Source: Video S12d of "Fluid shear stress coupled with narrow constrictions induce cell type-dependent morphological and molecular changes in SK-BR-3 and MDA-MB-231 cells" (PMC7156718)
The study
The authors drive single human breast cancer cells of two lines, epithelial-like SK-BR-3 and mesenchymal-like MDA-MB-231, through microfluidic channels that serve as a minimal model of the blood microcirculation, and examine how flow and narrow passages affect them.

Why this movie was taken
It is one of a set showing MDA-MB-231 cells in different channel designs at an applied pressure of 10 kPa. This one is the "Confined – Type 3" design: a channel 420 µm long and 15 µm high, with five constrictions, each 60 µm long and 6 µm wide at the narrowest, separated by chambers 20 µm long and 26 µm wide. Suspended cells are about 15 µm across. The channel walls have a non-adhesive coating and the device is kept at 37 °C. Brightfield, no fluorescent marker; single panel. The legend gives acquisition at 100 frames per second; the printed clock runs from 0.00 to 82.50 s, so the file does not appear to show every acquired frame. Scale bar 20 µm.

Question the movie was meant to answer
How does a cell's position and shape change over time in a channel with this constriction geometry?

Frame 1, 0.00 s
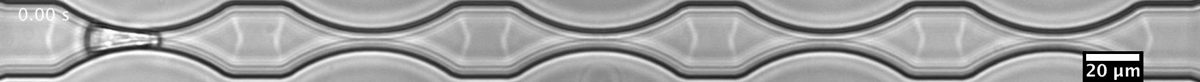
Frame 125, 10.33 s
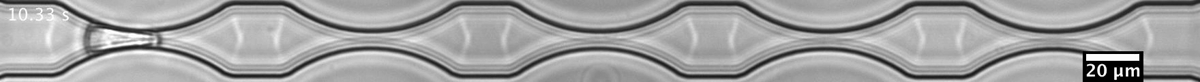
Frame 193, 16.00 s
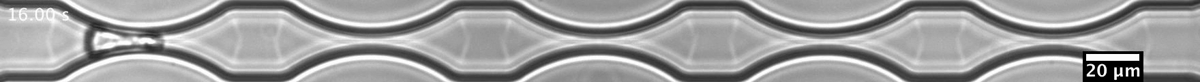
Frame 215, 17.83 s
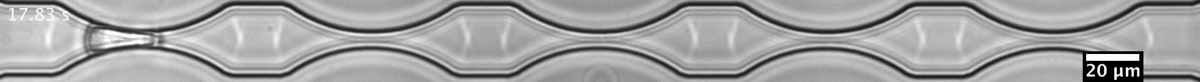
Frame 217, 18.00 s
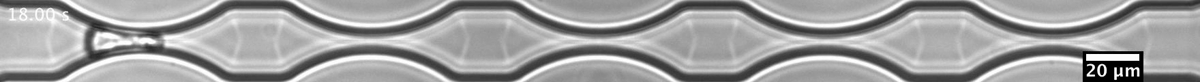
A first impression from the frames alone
The cell stops at almost the same depth in each of the first three funnels, although the holds there differ greatly in duration. Seen: at 0.00 s (throat 1), 75.33 s (throat 2) and 77.66 s (throat 3) the front lies about 6 to 7 µm past the neck and the rear about 21 to 22 µm before it, at a length of about 28 µm. The hold at this pose lasts tens of seconds in throat 1, about 1 s in throat 2 and about half a second in throat 3. Inference: a quick, mostly elastic entry depth set by stiffness, cell size and pressure is nearly unchanged, and only the waiting time to yield falls. If driving pressure had risen strongly, or the whole cell had softened, it should wedge deeper in later funnels. The pattern therefore favours a change in the slow, dissipative part, such as cortical crosslinks, a nucleus that has already yielded once, or wall lubrication. The notes left rising pressure and softening open and did not use entry depth to separate them.

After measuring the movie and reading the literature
Cell wedges at similar depths, then jumps
One cancer cell squeezed through a row of narrow passages was first seen stuck at nearly the same depth in three of four, but in two of those it then jumped to a second, deeper sticking point, so the matching depths do not show which property of the cell changed.

The first reader saw a cell stop at the same depth in three funnels, for ever shorter times, and inferred that only a slow, dissipative property had changed. The tests that could decide this cannot be run: pressure was not logged in the film, depth is not calibrated, arrival in throat 1 was not filmed, and there is one Type 3 cell. What follows separates what is seen from what is guessed.

The depth match is real in 3 of 4 throats. Measured against empty throats of the same frame, rear and front lie at -21.8 / +5.9 µm in throat 1, -20.95 / +6.85 in throat 2 and -21.8 / +6.1 in throat 3. Throat 2 is 0.7-1 µm deeper even at matched focus. In throat 1 the front is still for about 16-20 s, then the cell creeps, speeding up, until release at 74.7 s.

The reader missed what came next. In 2 of 3 later throats the cell jumps within one 0.167 s sample to a second hold: near -12 / +17 in throat 2, lasting about 1.2-1.5 s, and near -17 / +12 in throat 3, lasting about 4 s. Residence is longer in throat 3 than in throat 2. In throat 4 the cell is first seen about 11 µm deeper; a shorter shallow stop could have been missed.

The creep measurements disagree. At the deep pose, throat 1 (0.177±0.022 µm/s) and throat 3 (0.158±0.008) do not differ. At the shallow pose throat 2 is probably about tenfold faster than throat 1 at the same depth, though on seven frames and depending on focus correction. That, the jumps, and the much shorter residence in all 3 later throats favour some change after throat 1, as the reader thought. The deep-pose creep, the order of residence and throat 4 speak against a single steady loss of slow resistance.

In S12c, a Type 2 channel, the slowest pose is deeper than the first-throat pose in 6 of 6 later throats; S12b is ambiguous. The depth match therefore repeats in 0 of 2 testable movies.

My best guess, at about 45%, is that a cell of fixed volume plugs identical wedges at similar depth, so depth does not identify the property that changed. In S11 the cell looks shallower at 1 kPa, which counts against pure geometry. Softening, dissipation and pressure steps remain open.

The source reports long first arrest and smooth later crossing, not depths or second holds. HL60 cells showed no effect of a first constriction after recovery. This is a modest correction from one cell.

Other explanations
Change in slow dissipation only, as the reader proposed (about 20%). For: all 3 later residences far shorter than T1; T2 probably creeps about tenfold faster at the same shallow depth; T2 and T3 jump in under 0.167 s across depths T1 took tens of seconds to creep through. Against: no creep difference at the deep pose in T3; T3 longer than T2; T4 deeper, which is close to the reader's own refutation test.
Softening, shape memory or plastic change (about 20%). For: the paper infers plastic memory; T4 deeper; S12c later throats deeper in 6 of 6. Against: T3 returns to the shallow depth and shows T1's deep-pose creep.
Steps in driving pressure, for example through the parallel channels of Fig. 1a (about 15%). For: sudden jumps of 4-9 µm after slow creep, then renewed holds. Against: no creep difference T1-T3; no change at the left edge of the field at the jumps; untested without a log.
Focus or stage artefact of the poses (<3%): they survive focus matching. One of the jumps (frame 935) coincides with a stage shift of 1.28 px in y (97th percentile), too small and in the wrong axis to create it, though a mechanical knock is possible there.
Clock error: legend 100 frames/s, clock 12. It would rescale all times and speeds together, not depths or ratios.

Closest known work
Nearest opened: PMC7156718 (source). Same: long first arrest, short later crossings. Left as new: second holds in 2 of 3 later throats and depth and creep by throat, in one cell. PMC4778142 (opened, passages): HL60 cells in two sequential constrictions; after complete recovery, second entry time and velocity were not affected by the first. Same question of memory; different cells and recovery. PMC10786721 (opened, passages): MDA-MB-231 entry into a constriction 8, 10 or 12 µm wide; no serial throats in the passages read. PMC6722803, PMC6255798, PMC10366299, PMC11838009: search results only, not opened. The search is limited to open papers, so absence in print is not shown.

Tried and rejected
Interior texture matching to see whether the cell turned over: dominated by wedge shape (poses within one throat also matched mirrored), uninformative. Wall gap as a pressure gauge: follows focus, no usable signal. Stage shift, focus and left-edge activity at the jumps: no consistent link, one coincidence at frame 935. Chamber crossings: not resolved at 0.167 s. My own first statement that T1 creeps throughout was too strong: its front is still for about 16-20 s.

